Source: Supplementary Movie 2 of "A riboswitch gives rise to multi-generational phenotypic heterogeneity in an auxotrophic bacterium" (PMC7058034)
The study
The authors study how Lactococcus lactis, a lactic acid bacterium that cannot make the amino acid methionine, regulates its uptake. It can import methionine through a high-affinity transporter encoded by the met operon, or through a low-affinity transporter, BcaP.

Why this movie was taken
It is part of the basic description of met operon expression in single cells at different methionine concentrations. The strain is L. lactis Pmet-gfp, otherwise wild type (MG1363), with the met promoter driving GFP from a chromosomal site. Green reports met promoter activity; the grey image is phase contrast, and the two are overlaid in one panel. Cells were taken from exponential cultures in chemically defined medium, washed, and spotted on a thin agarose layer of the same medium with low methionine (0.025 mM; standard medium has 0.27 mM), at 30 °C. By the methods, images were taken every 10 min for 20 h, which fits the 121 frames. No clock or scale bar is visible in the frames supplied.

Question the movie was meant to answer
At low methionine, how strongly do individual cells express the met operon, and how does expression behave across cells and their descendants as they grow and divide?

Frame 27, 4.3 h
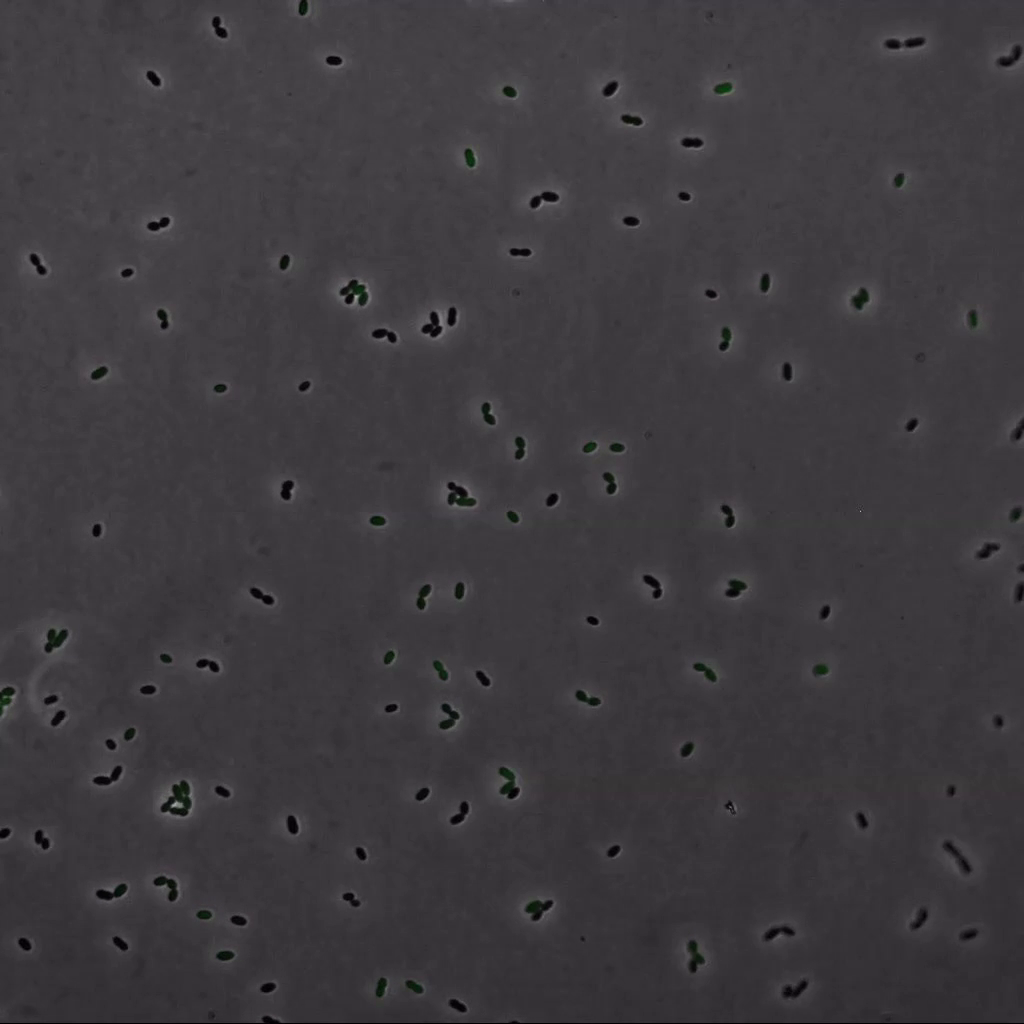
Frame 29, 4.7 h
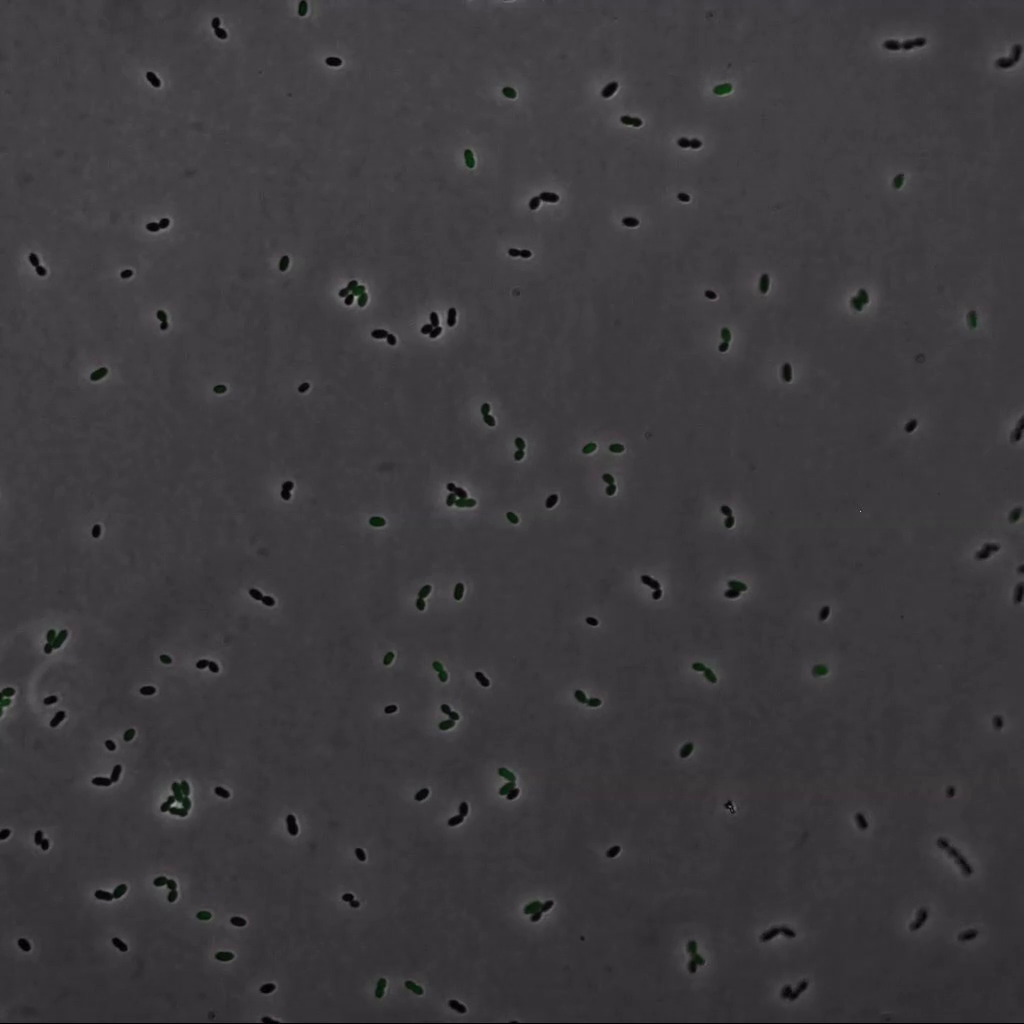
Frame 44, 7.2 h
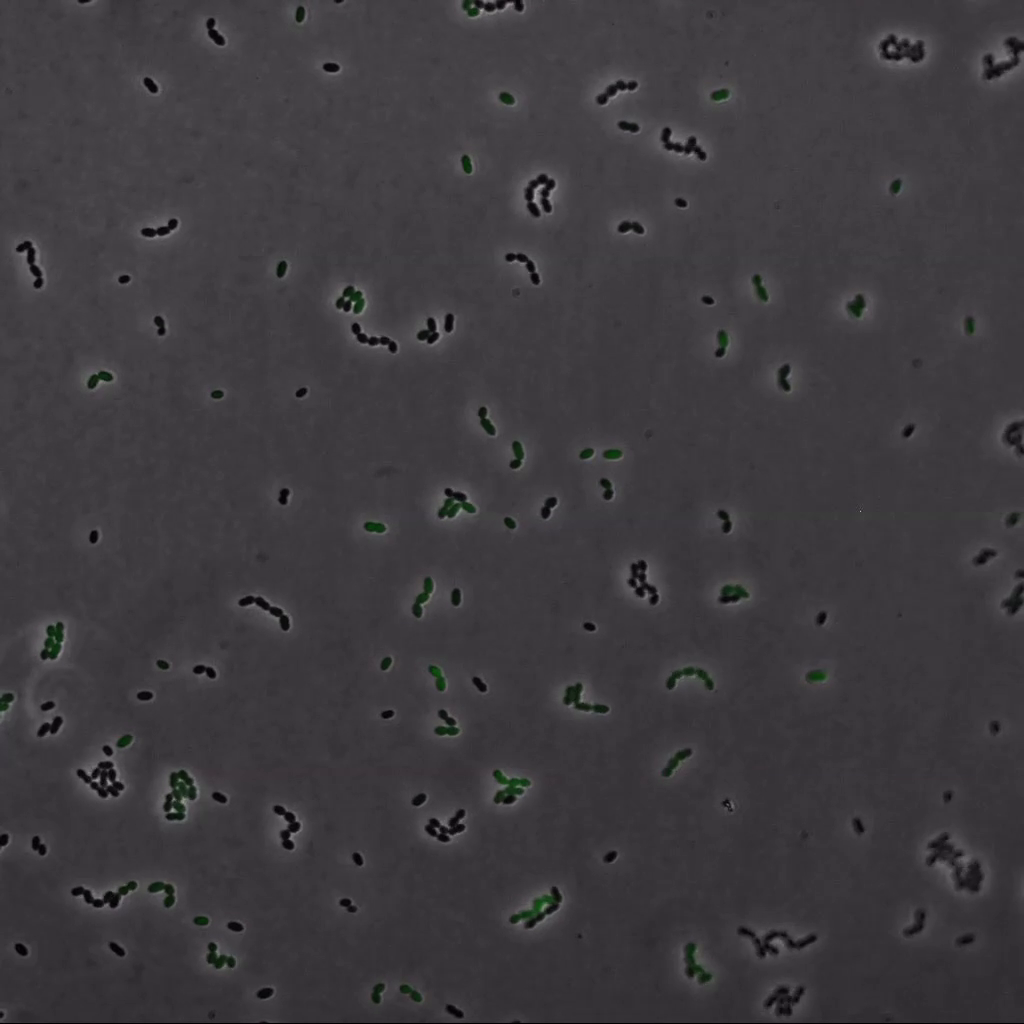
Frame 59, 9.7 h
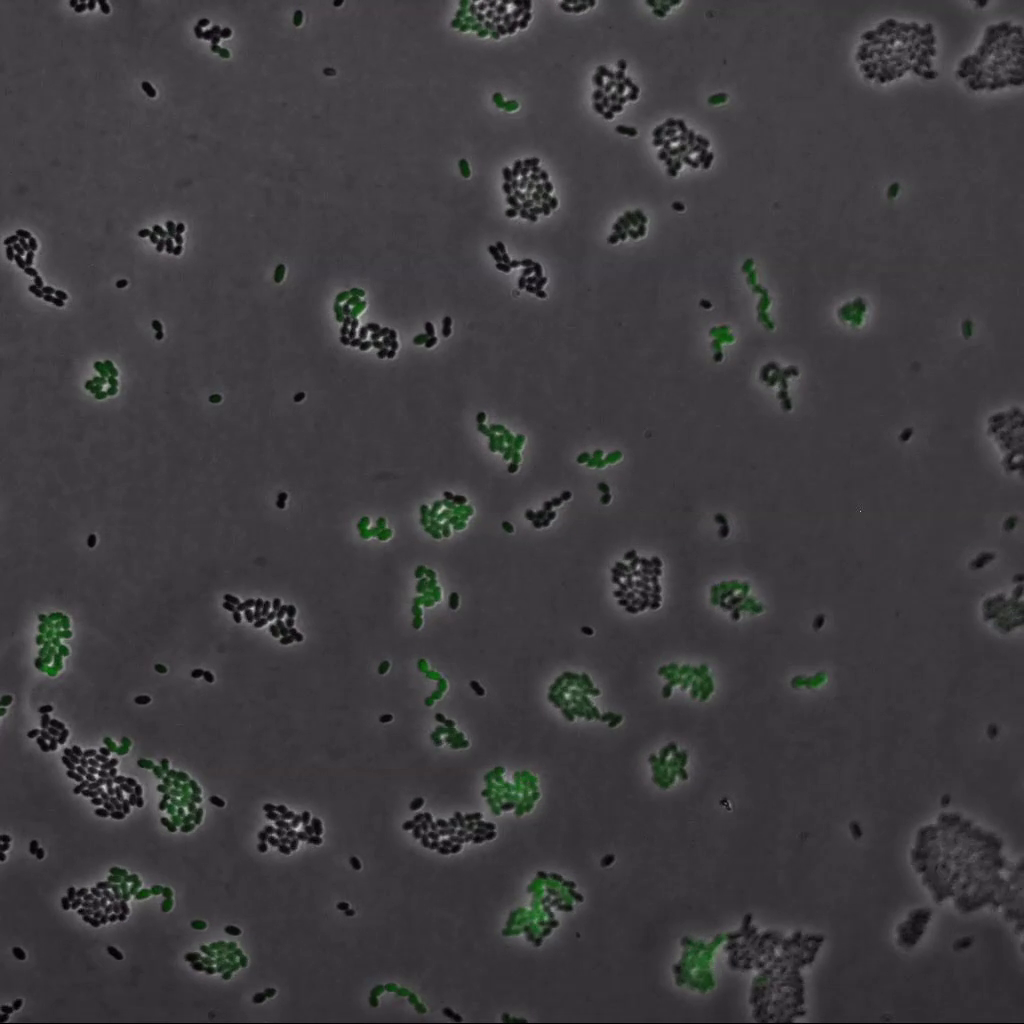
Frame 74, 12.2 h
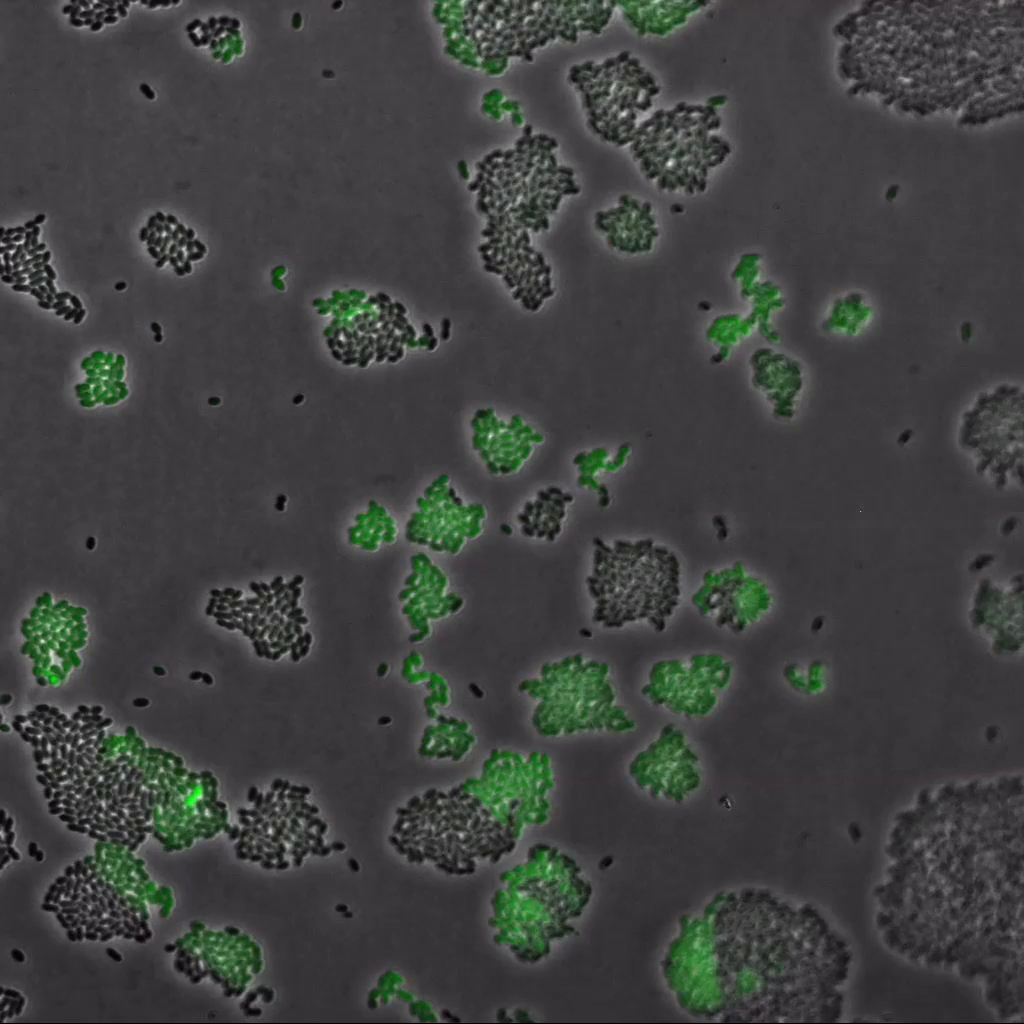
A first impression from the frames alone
Met-low lineages grow at least as fast as met-high ones at 0.025 mM methionine without visible reporter. Seen: well-focused dark pairs become colonies of tens of cells with no evident GFP and are often larger than met-high neighbours at the same time. Established: the cells need imported methionine, and BcaP is the low-affinity route. Inference: several doublings should dilute inherited transporter, so these cells may run on weak basal met expression, on another uptake route such as peptides or a third carrier, or on methionine released by dying or neighbouring cells. Visible met expression may then be a costly or precautionary state rather than a requirement.

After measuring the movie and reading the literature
Dark lineages that regrow do so sooner
Among bacteria that regrew on methionine-poor agar, 16 dark lineages restarted about an hour earlier and divided slightly faster on average than 27 that glowed for the methionine transporter, but most dark cells (26 of 42) had not regrown by then, and the same head start appears on methionine-rich agar.

Lactococcus lactis cannot make methionine, so a dark cell that keeps dividing at 0.025 mM must import it. The first reader saw dark colonies growing and often larger than green neighbours. That is correct for the lineages that grow, and no further. Counting all lineages there is no dark advantage (median growth 1.05x dark, 2.46x green, p=0.44), and fewer dark ones had regrown: 16 of 42 against 27 of 44 by 9.5 h, 20 of 42 against 33 of 44 at the end.

Among growers, classed by green level before growth, 16 dark lineages grew at 0.70 doublings per hour and 27 green ones at 0.53, with restart at 5.3 and 6.7 h. The slope difference survives changes of cut-off and field edge; the lag difference weakens in one version. At matched size the rates are 0.61 and 0.53, so much of what the eye sees is a head start.

'No visible reporter' means below the overlay floor. After growth stops, dark colonies turn faintly green, about a quarter of the green level, while 22 dark cells that never grew stay at the floor. The paper's cytometry agrees: dark colonies at low methionine lie between the green ones and fully repressed ones.

How dark cells live is already in the paper: BcaP plus weak met expression. Without bcaP all cells are green, and the met mutant does not grow at the lowest methionine. A third carrier as main supply is unlikely, although a triple mutant still grows slowly at 10 mM. The paper's 48 h colonies favour green slightly, opposite to the early growth here; the two measures differ, so they need not conflict.

The gap itself is not a low-methionine effect as far as the movies show. At 1 mM, 9 dark growers also restarted sooner than 18 green ones, 4.0 against 5.8 h, although my first, late-window analysis was null. At 0.27 mM there was none (7 and 13 growers). This suggests that green marks a state carried from the preculture, perhaps past starvation, that delays restart. That cause is inferred; dilution of GFP, survivorship and expression burden remain open.

There is no independent 0.025 mM movie: Movie 4 is this same recording. Mutant growth on the same pads, raw images with a GFP-free strain and a starvation marker were not available, and would be needed before calling visible met expression costly or precautionary. Interest is modest.

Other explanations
(1) Slow cells concentrate GFP and fast cells dilute it: contributes, 0.2 as main cause. Green precedes growth in the movie, but growth differences in the preculture are not excluded.
(2) Burden of the met transporter or of making GFP: 0.15. Fits both 0.025 and 1 mM; Movie 1 shows no gap.
(3) Survivorship, only the fittest dark cells regrow: contributes, 0.3 (overlapping). Supported by 16/42 against 27/44 in Movie 2; in Movie 3 regrowth is 9/13 against 18/21.
(4) Advantage of BcaP use specific to low methionine: 0.1. Against: same head start at 1 mM.
(5) Peptides or a third carrier as main route: 0.05. Met mutant fails at low methionine. However the triple mutant lacking met, bcaP and brnQ still grows slowly at 10 mM, like the double mutant (Supp. Fig. 9), so some weak extra uptake exists and 'only two systems' is not strictly shown.
(6) Methionine from dying cells: untested, 0.05.
(7) Methionine carried over: cells washed three times; not excluded.
(8) Focus, drift or merging: under 0.1 in Movie 2; edge and jumps removed, no trend with x, y or starting size.

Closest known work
PMC7058034 (source, opened; the only paper opened): same strain, same two states, and the explanation of how dark cells grow. Left as new: per-lineage lag and rate, the lower regrowth fraction of dark cells, and the same head start at 1 mM.
Search abstracts only, not opened: PMC2258413 and PMC3045321, bimodal stringent-response gene rel in mycobacteria under nutrient depletion: similar starvation-linked split, different organism, no transporter. PMC3771891, S. aureus methionine genes under T-box, CodY and stringent control: same regulators, no single-cell growth. PMC9071158, theory of several transporters for one nutrient.

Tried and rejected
Movie 4 as a replicate: pixel-identical to Movie 2. Full tracker on three other movies gave no output; a lighter one was used. First Movie 3 comparison, late window with merged colonies: null; repeated in an early window. General dark advantage: rejected once non-growers are counted (p=0.44). A gap specific to low methionine: not supported. Dark state as zero expression: rejected. Field position and starting size as causes: no correlation.

